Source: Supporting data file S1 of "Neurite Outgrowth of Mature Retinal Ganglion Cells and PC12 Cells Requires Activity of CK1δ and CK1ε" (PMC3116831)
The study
The authors cut the optic nerve and injure the lens of adult Sprague-Dawley rats, which puts retinal ganglion cells (RGCs) into a regenerative state. Five days later they culture the dissociated retina on poly-D-lysine and laminin, and use small-molecule CK1 inhibitors to test what these kinases do in neurites and growth cones.

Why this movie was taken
It is the vehicle control (DMSO plus the transfection reagent Effectene, no inhibitor) for a companion recording with the CK1 inhibitor D4476. An RGC with a neurite, 48 h in culture, is filmed in a flow-through chamber (medium 1 ml/h). Single panel, greyscale transmitted light (phase contrast or bright field), 40×, no fluorescent marker. The movie opens with a title card. Recording is stated as 4 h; the printed clock is taken to be in minutes and reads 210' in the last usable frame. The frame interval is not stated. Printed scale bar 20 µm.

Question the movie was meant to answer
How do the neurite, growth cone and cell body of a cultured RGC behave over several hours in vehicle alone?

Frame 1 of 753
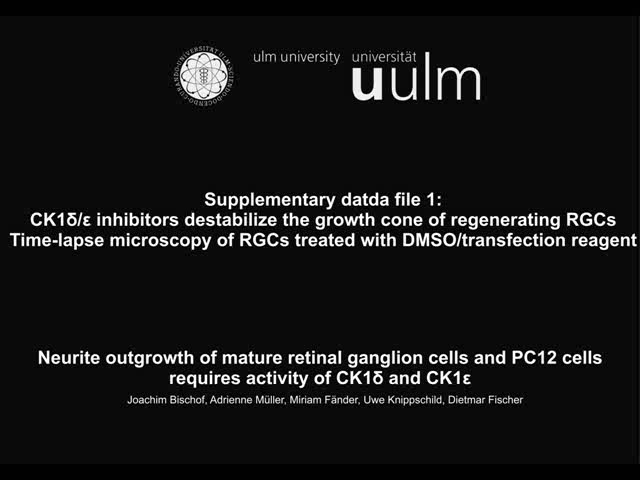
The system is an adult rat retinal ganglion cell, the neuron whose axon forms the optic nerve. Mature RGCs normally regrow an injured axon poorly, but lens injury causes inflammation in the eye, and earlier work showed that the resulting cytokines, such as CNTF, switch these cells into a growth programme. Once dissociated and plated, a primed RGC can extend a new neurite over laminin, which its integrins bind. At the tip, the growth cone pushes out filopodia and lamellipodia by actin polymerisation, while myosin-driven flow pulls actin back. Adhesion to laminin turns that flow into traction, and microtubules advance behind to consolidate the shaft. The soma supplies membrane, proteins and organelles by axonal transport.

CK1δ and CK1ε are kinases whose known substrates include tubulin and microtubule-associated proteins such as tau, so blocking them could plausibly unsettle this machinery. In this control CK1 should remain active; the cell receives only DMSO and transfection reagent, which tests whether vehicle, flow and filming alone disturb growth.

No cell is visible yet: the frame is a title card naming the vehicle treatment. Its statement that inhibitors destabilise growth cones is the authors' conclusion, and the state of this RGC remains unknown.

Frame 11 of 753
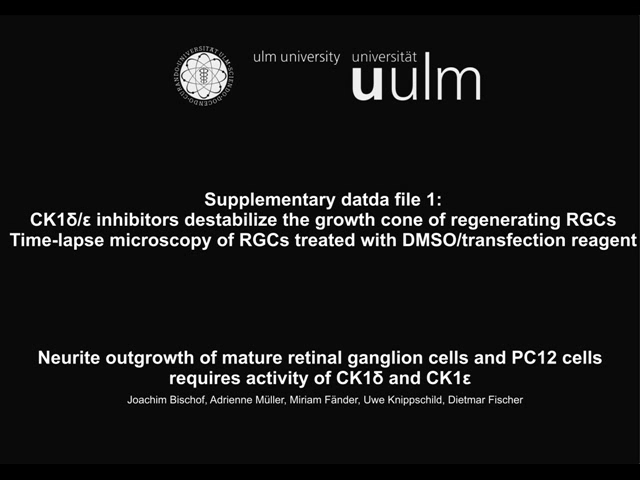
The retinal ganglion cell has still not come into view: the title card simply stays up, so this interval says nothing about its neurite, growth cone or soma, and no recording time has demonstrably passed for the cell.

When the RGC appears, its first image will be the baseline for judging the vehicle. A neurite already present at 48 h in culture would show that this neuron had entered growth before filming, though not whether it is still growing. That will depend on whether the growth cone goes on to advance, pause or retract. Pauses and brief retractions are known in healthy growth cones elsewhere, so one such episode here would not by itself point to harm from DMSO, Effectene or the flow chamber. Lasting collapse, beading of the shaft or shrinkage of the soma would be more worrying.

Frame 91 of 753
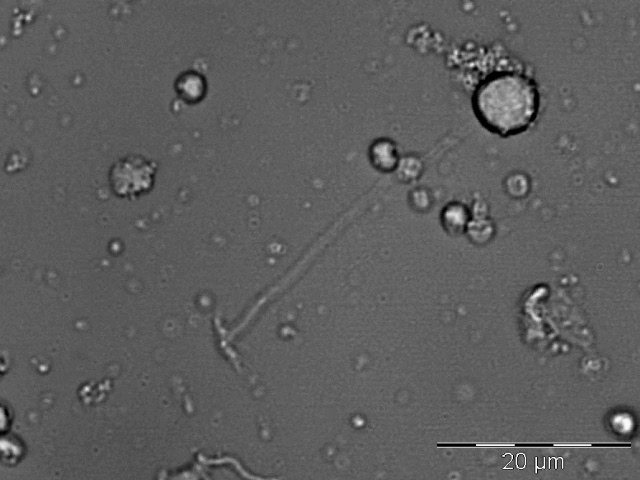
The retinal ganglion cell now comes into view with a neurite already formed, so it entered growth before filming, though one image cannot show whether it is still extending. The rounded soma has a smooth, intact outline, and a slender shaft can be followed from near it, past small rounded cells or remnants from the dissociated retina, to a tip roughly 35 µm from the soma's edge by the printed bar. On that scale the soma is only about 7 µm across, small for a rat RGC, so absolute lengths need caution.

The shaft's straightness suggests tension between soma and an adhering tip, with microtubules probably supporting it. The growth cone splays into two narrow arms across the shaft's axis, without an obvious broad lamella. These arms are probably actin-rich protrusions gripping laminin on both sides; the cone could be pausing, turning or starting to branch. With no beading or soma collapse evident, this is a usable baseline. No treatment label is printed yet, so whether vehicle is already present is unknown.

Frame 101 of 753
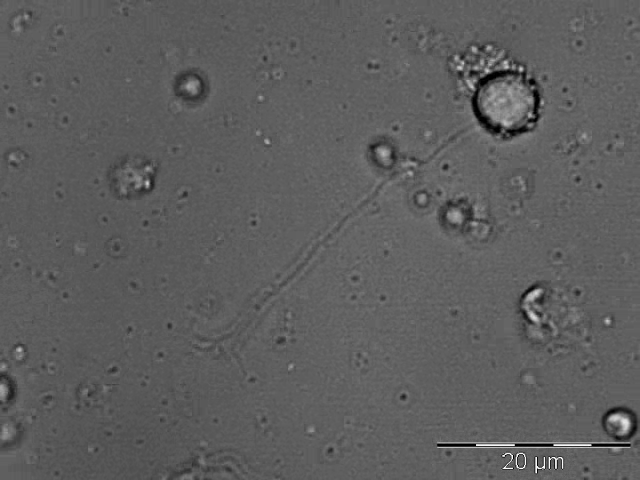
The growth cone is remodelling its tip while the shaft behind it stays put. The crosswise pair of arms soon gives way to a small, blunt, fan-like end. The tip then forks, sending one arm about 3-4 µm ahead and to one side, while a fainter, thinner one, almost 3 µm long, diverges on the other and ends at a small particle. The fork's base has barely moved, so this is exploration without clear net advance. Actin assembly at the edge is probably outpacing retrograde flow in these new protrusions, with microtubules yet to commit to either.

The earlier reading of the bright crossbar as two growth-cone arms is now less secure, because material drifts past this tip and the bar could have been partly debris.

The neurite can now be traced right up to the soma, supporting its origin there, though a focus shift contributes to this and to the shaft's double-edged look. The soma remains round and the shaft continuous, so filming has caused no visible damage so far.

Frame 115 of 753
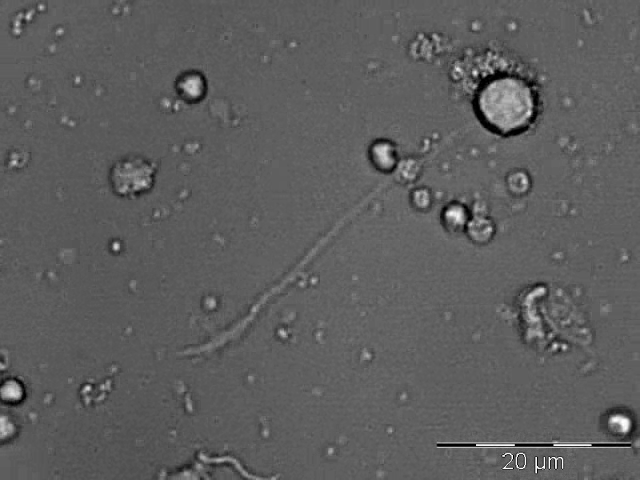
The growth cone resolves its fork by ending on one arm. The cell is badly out of focus for most of the interval and loose material drifts over the tip, so the leading arm is hard to follow. The thin side process is clearer: almost 3 µm long and ending at a small particle, it stays in place through most of the interval, probably held by adhesion there. By the current frame it is gone, and the neurite bends smoothly into a single tapered tip on the side of the former longer arm, reaching about 2 µm beyond it. Probably adhesion stabilised this arm and microtubules began entering it while actin disassembled in the other, the usual way growth cones turn. A refocus coincides with this last step, so part of the apparent extension may be optical.

Refocusing also shows that the double-edged shaft was one process. The distal neurite is now sharp while its stretch near the soma fades, probably because it leaves the rounded cell above the laminin surface. The soma keeps its size and outline, and the shaft shows no beading.

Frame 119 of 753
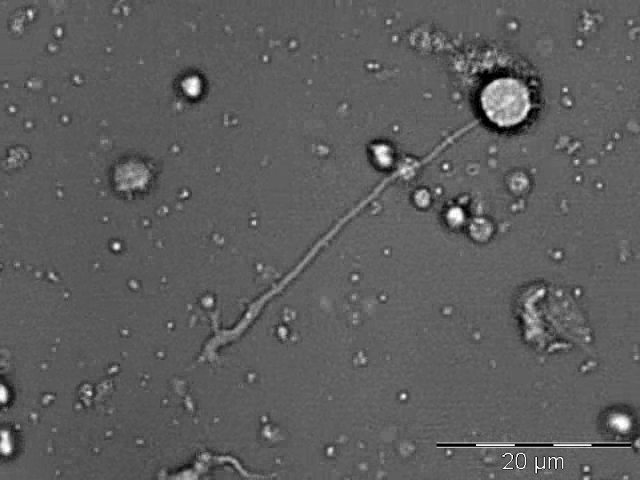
The growth cone has abandoned the arm it seemed to have chosen and is probing in new directions. The tapered, bent tip vanishes within a single frame step, leaving a blunt end about 3 µm back with a thin process rising sideways from it. The end then becomes a small fan with short, fine projections, pointing more nearly along the shaft's original line and about 1-2 µm beyond the blunt stage. The side process now joins the neurite a few micrometres behind the tip, close to a small round particle it may be touching.

My earlier suggestion that adhesion and microtubules had stabilised the bent arm now looks wrong: such rapid loss suggests weak attachment and actin-based exploration. Probably actin disassembled there while new assembly began elsewhere.

The shaft stays in place, continuous to the soma and unbeaded, so this is local withdrawal, not collapse. The soma's narrower bright centre and thicker rim accompany refocusing and do not show shrinkage.

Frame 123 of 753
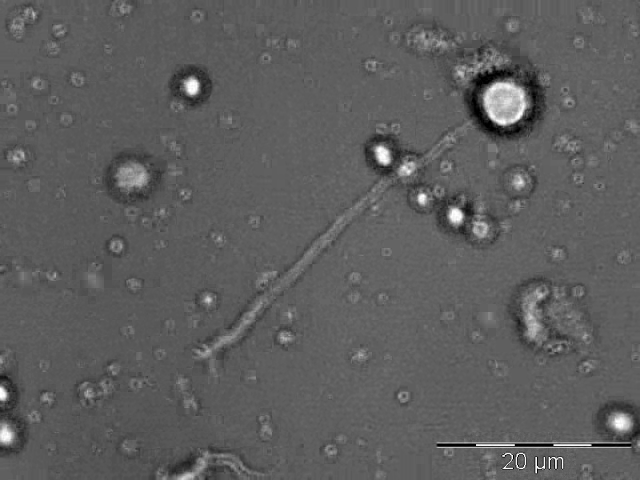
The growth cone has withdrawn its sideways process and is now probing on the opposite flank. The process next to the small round particle disappears within one frame step, at the start of the interval, while the particle stays put, so any contact was too brief or weak to hold the process or drag the particle. The kink in the distal neurite straightens at the same step, which suggests the process had been pulling the shaft sideways and that tension along the axon realigned it once that pull was lost.

The tip first narrows, then splits into short, finger-like projections, while a faint process about 2 µm long appears on the other side just behind it. Actin is probably being disassembled and rebuilt locally, with no side yet stabilised by adhesion or microtubules. The tip has moved less than about 1 µm, so exploration continues without clear advance.

Defocus explains the broader, double-edged shaft and smaller bright soma centre, and may hide finer filopodia; neither structure shows visible damage.

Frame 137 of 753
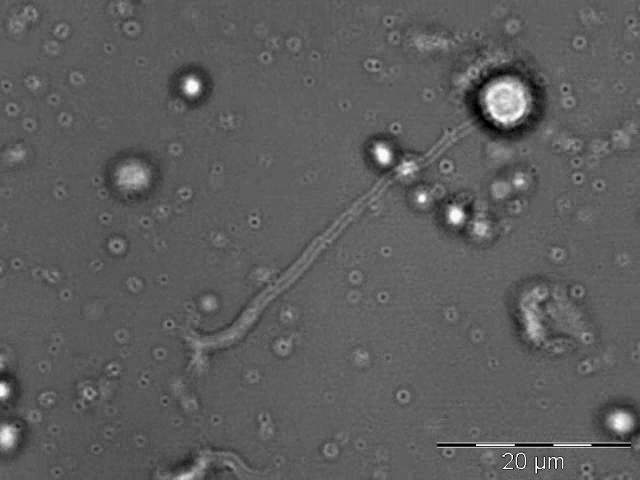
The growth cone is still testing several directions, but the distal neurite is now being drawn into a new heading. The faint flank process first lengthens to about 3 µm, making a clear fork, then disappears as the tip narrows into one slender point. A fork soon reappears and persists to the current frame, its short arms spreading to either side of the tip. Such quick loss and regrowth suggests actin turnover with weak, short-lived adhesion, though refocusing could hide the thinnest arms.

Over the same interval, the last 4-5 µm of neurite curves away from the longer arm's side, while the rest keeps its line. Probably the shorter arm or the cone's base has gripped laminin and is pulling the flexible end sideways. The tip has shifted only about 1-1.5 µm, mostly laterally, so this is reorientation more than elongation, and the earlier bent tip's loss warns against calling it a committed turn.

The shaft remains continuous and unbeaded and the soma round, with no visible damage.

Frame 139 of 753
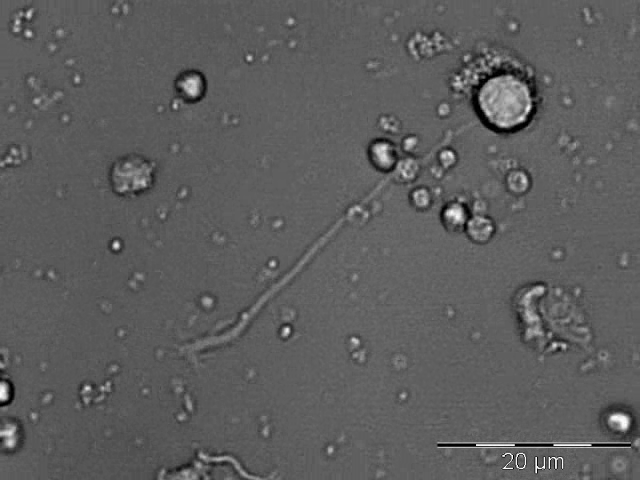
The growth cone keeps the new heading and may be edging along it. The bend in the distal neurite persists, and beyond it the neurite now tapers into a slender tip about 1 µm farther on, while the longer side arm of the fork is reduced to a short, faint spur. This fits actin disassembly in that arm with continued protrusion ahead, but the plane of focus changed too, so the small gain is not secure. The bend itself survives the refocus, which supports a real reorientation, probably held by adhesion to laminin near the tip.

A very fine line also runs beside the bend on its inner side. It may be a thin filopodium or the edge of a flat membrane veil, though it could be an optical fringe.

The sharper soma looks larger and textured because of focus, not swelling. The granular material along its far side was already faintly present, so it is not new blebbing, and the shaft shows no clear beading.

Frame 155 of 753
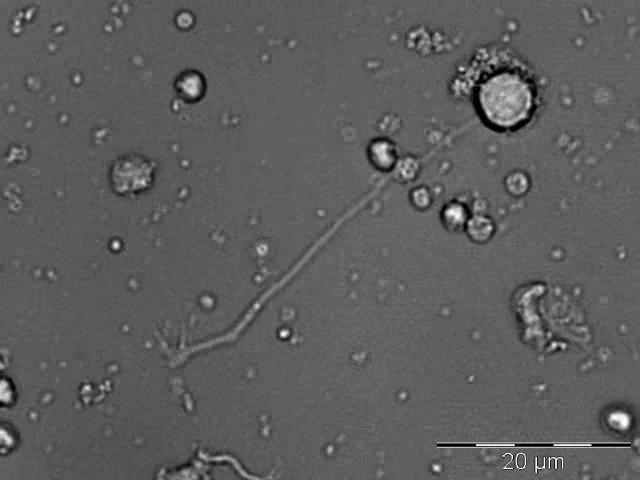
The growth cone is consolidating its new heading while its actin-rich tip keeps being rebuilt. It first opens crosswise arms, then sends a slender process forward as side arms shift and fade. The tip next becomes a small hand of short fingers, its farthest reach so far, before dropping back about 3-4 µm. Now two or three fine filopodia, up to about 4 µm long, rise from the flank toward which the neurite has turned.

The thick neurite loses little of its ground: it ends roughly 1.5 µm beyond its earlier position, and the bend survives every reshaping. Probably laminin adhesions and microtubules hold this segment while the leading actin protrusions, weakly anchored, collapse and regrow. That makes the reorientation more convincing than net growth.

The fine line inside the bend has gone, so it was transient or optical. The soma stays round and the shaft continuous; the withdrawal is local, with no visible damage.

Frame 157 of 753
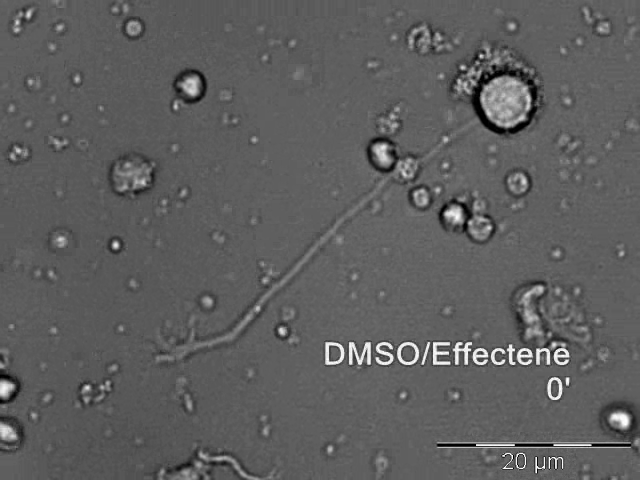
The growth cone is pushing its tip forward again just as the vehicle phase apparently begins. The blunt end has become a thicker finger reaching about 1.5-2 µm farther along the new heading, and fine filopodia still rise from the same flank in altered positions. Actin assembly probably outpaced retrograde flow at the leading edge. The tip has lost similar gains before, so this is not yet secure elongation. The bend and the shaft behind it hold their place, which suggests that adhesion still anchors this segment.

The "DMSO/Effectene 0'" label implies that the earlier frames were a pre-treatment baseline. The 4 h recording and 210' final clock reading would fit roughly 30 min of baseline. The fork switching, withdrawals and turn therefore probably reflect this RGC's own behaviour before vehicle. The advance seen now is too immediate to attribute to DMSO or Effectene. The soma remains round and the shaft unbeaded.

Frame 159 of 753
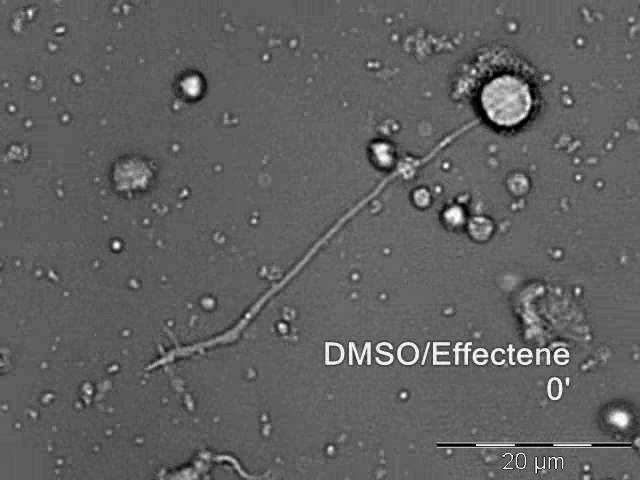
The growth cone is still pushing forward, and its tip now veers away from the flank carrying the filopodia. The blunt finger has become a tapered point about 1.5 µm farther on, more than refocusing alone would readily explain. Actin assembly is probably still favoured at this leading point. The filopodia behind it are being replaced: the tall one nearest the bend has gone, leaving only a small rod-shaped particle that already lay on the substrate beside it. One oblique filopodium and a short spur stand closer to the tip.

Two rounded cells at the field's edge have gone and many particles are new or shifted, probably because the medium exchange disturbed loosely attached material. The RGC's soma, shaft and bend hold their places, so its laminin adhesion seems firm enough to resist this. Sharper focus shows the shaft continuous to the soma; slight thickening at the bend is not clear beading. With the clock still at 0', vehicle effects cannot yet be judged.

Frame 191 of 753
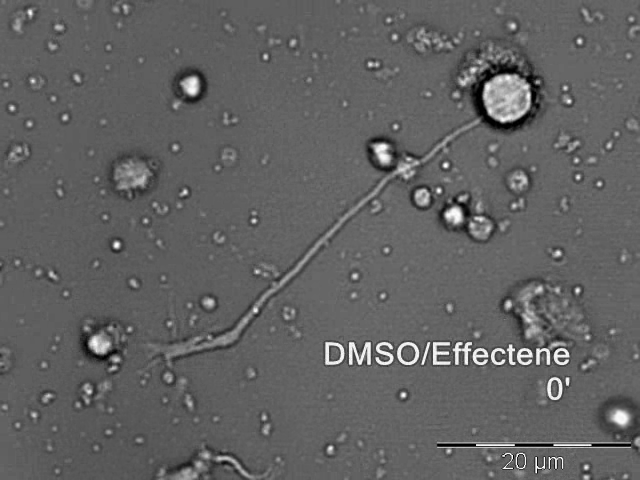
The growth cone has rebuilt its tip repeatedly and now ends in a broader, flatter fan, without clear net elongation. The tip that had veered to one side soon pulls back into line with the bent segment. It then bursts into a star of filopodia, some about 5 µm long, and most of these shrink until the end is blunt and nearly bare. By the current frame fine projections splay forward again, probably with thin membrane between their bases, so actin assembly recovered quickly. The earlier veer was therefore another transient probe, not a new turn.

Meanwhile a loose rounded cell drifts in, lingers beside the bend, overlaps the neurite and moves on past the tip. The bend survives this passage, so adhesion to laminin probably still anchors it. The blunt stage began before the overlap, so the passing cell need not have caused it.

Soma and shaft remain intact. The clock still reads 0' throughout, so it probably updates in coarse steps, and some vehicle exposure may already have elapsed.

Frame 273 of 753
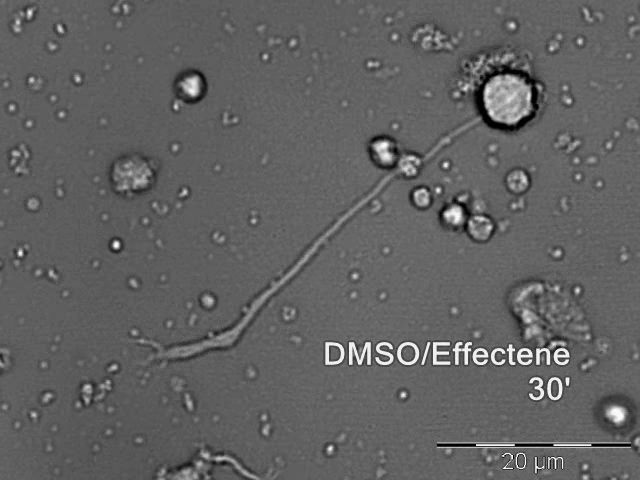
The growth cone keeps cycling between extension and withdrawal under vehicle, without net elongation. If the clock steps are evenly spaced, this interval runs from roughly 15 to 50 min. Its splayed fan narrows to a blunt end, sends a very fine process several micrometres ahead, then forks. That fork becomes one tapered tip about 5 µm beyond the thick neurite's present end, the farthest reach so far, but this withdraws too, leaving a small fan and now short, forked filopodia. Actin assembly probably drives each advance; without lasting adhesion or microtubule entry, retrograde flow and disassembly reclaim it.

The thick neurite and its bend hold their ground throughout, so laminin adhesion and microtubules probably still secure that segment. The soma stays round and the shaft continuous and unbeaded.

The clock jumps straight from 0' to 30', confirming coarse steps. The cycling resembles the apparent pre-vehicle behaviour, so DMSO and Effectene have neither frozen nor collapsed this growth cone so far, although subtle slowing cannot be excluded.

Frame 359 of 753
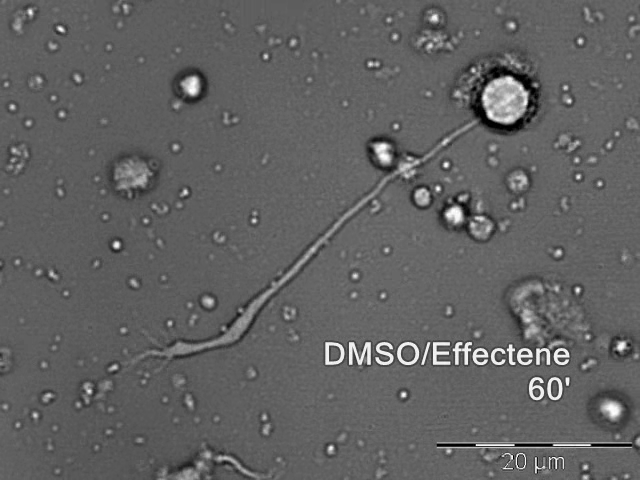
The growth cone goes through several rounds of large protrusion and loss, and ends with its probing directed mainly forward but reaching only about as far as it did at the start. It first swings a process about 5 µm long sharply to one flank, then loses it and sends one forward. A wide fork follows, with arms of 4 µm or more. These shorten into fingers and nearly vanish before a slender leading process grows again, repeatedly hooking and splaying. Now it extends about 4-5 µm beyond the thick neurite, flanked by hair-fine filopodia on both sides. The thick part ends at about its old position or slightly behind, so actin-based protrusion is probably still outrunning microtubule entry.

The neurite has become thicker and smoother just behind the bend, perhaps because membrane, organelles or microtubules are accumulating at this anchored turn. A focus change may exaggerate this, and may account for the soma's slightly smaller bright centre.

At the 60' label, vehicle has not stopped protrusion or collapsed the growth cone.

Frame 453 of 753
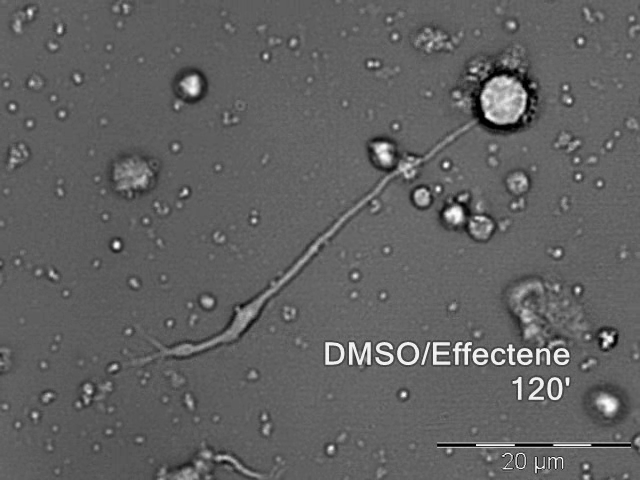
The growth cone is still cycling vigorously through extension and withdrawal under vehicle, and it ends with almost no net gain. A long forward arm and a flank arm spread widely early on, then shorten; the tip becomes short fingers, a single stout process and fingers again. Filopodia later open into a wide star with arms several micrometres long. By the 120' label, most of these are gone, leaving one slender forward process and one oblique filopodium, with the tip reaching about as far as at 60'. Actin assembly therefore recovers after each loss, probably without enough adhesion or microtubule entry to hold the ground gained.

The slower change is in the shaft: the broad thickening at the bend has condensed into an angular swelling about 1 µm nearer the soma, while the segment beyond it has thinned and carries a smaller bulge near the tip. Membrane, organelles or bundled microtubules have probably been redistributed there; an incipient branch or early varicosity is also possible. One distinct swelling in a continuous shaft, with a round, intact soma, is not degenerative beading, but it is worth following.

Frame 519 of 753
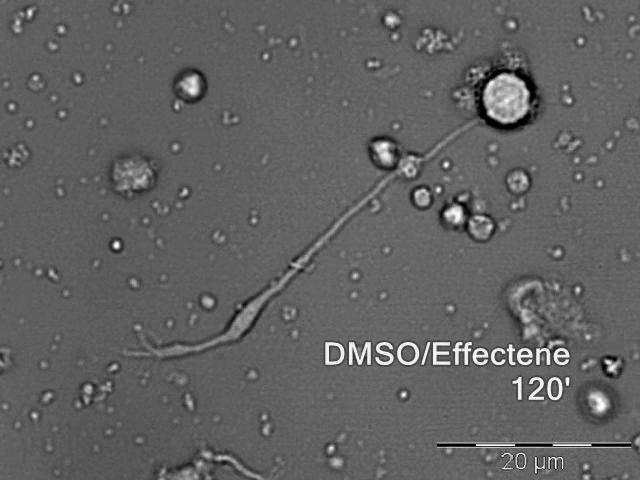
The growth cone goes through more cycles under vehicle. Its slender forward process thins and shortens, leaving at one stage a blunt end with little more than a side filopodium. Fingers reappear and a leading process regrows, briefly reaching almost 2 µm farther than before; by the current frame the tip forks into a forward arm and an oblique arm with a divided end, and most of that gain is lost. Actin assembly still restores protrusions that probably lack lasting adhesion or microtubule support.

The swelling behind the bend changes shape repeatedly and settles into a smooth spindle, while the bulge near the tip flattens. This fits mobile axoplasm or organelles better than a fixed varicosity. The swelling's angular corner has gone, weakening my suggestion of an incipient branch.

About 8 µm nearer the soma, a small lobed particle abruptly appears on the shaft and stays there, sometimes jutting out on both sides. It arrives complete within one step, so it is probably drifting debris caught by the axon's surface and not a filopodium growing out. Soma and shaft stay intact, without progressive beading, within the period labelled 120'.

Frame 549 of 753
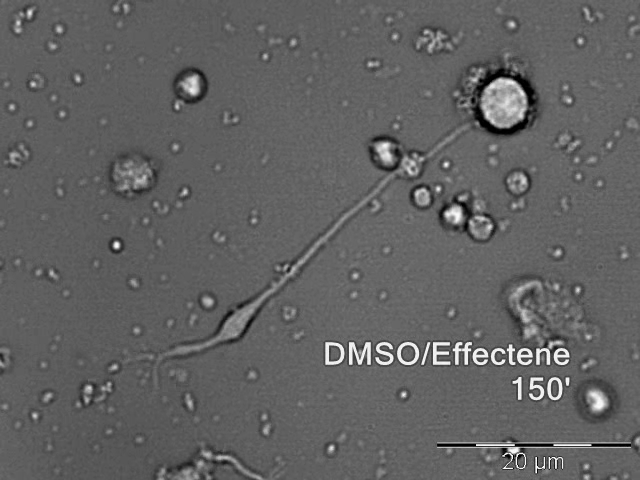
The growth cone swaps its side arm from one flank to the other without gaining ground. The divided oblique arm is lost first, leaving a thin forward process that briefly splays and hooks before tapering. Then, by the current frame, a new filopodium about 3 µm long stands on the opposite flank. Actin assembly therefore still restarts at new sites at the 150' label, while the thick neurite ends slightly farther back.

Behind this cycling, the swelling shifts about 1 µm toward the tip and broadens into a diamond, and the particle stuck to the shaft is carried about 1 µm the same way. Bulk forward movement of axonal material occurs in growing chick sensory and Aplysia neurons [PMC5544698], but two tiny bumps on the same flank of the shaft, just ahead of the particle, do not move. Unless those bumps are fixed to the substrate, this stretch of axon is not flowing forward as a whole. The particle may instead ride on moving surface membrane, with the swelling's contents shifting separately inside. The soma shifts perhaps 0.4 µm toward its neurite, consistent with tension, but remains round. The shaft stays continuous, without spreading beads.

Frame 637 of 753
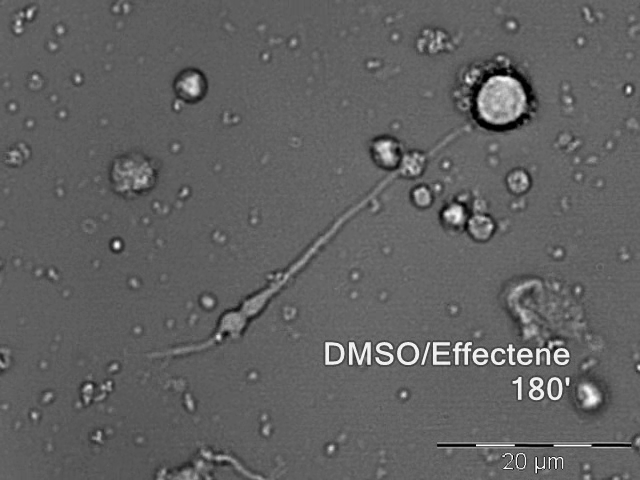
The growth cone goes through further forks and losses, but its activity is weaker, while the swelling behind it splits in two. The side filopodium withdraws first, leaving a slender process. Forks and side arms open and close, mostly thinner than those seen around the 60' and 90' labels, and resolve into a single tapered tip about 2 µm short of the earlier reach. Overall change at the tip is now a little over half what it was then, only partly explained by softer image contrast. At the 180' label actin assembly still restarts, but less strongly, and the segment beyond the swelling has thinned.

At the bend, the swelling lengthens, grows short points along its distal edge, then pinches into a rounded leading lobe and a smaller trailing one. Probably organelles or axoplasm are separating into packets, and the points may be shaft filopodia, which revives an incipient branch as a possibility. Two adjacent swellings are still not beading along the axon.

The particle on the shaft is carried about another 1 µm tipward, at roughly 2 µm per hour, far slower than fast axonal transport, while the two bumps ahead of it stay put. The round, intact soma now shifts mostly sideways, which weakens my suggestion that neurite tension was pulling it.

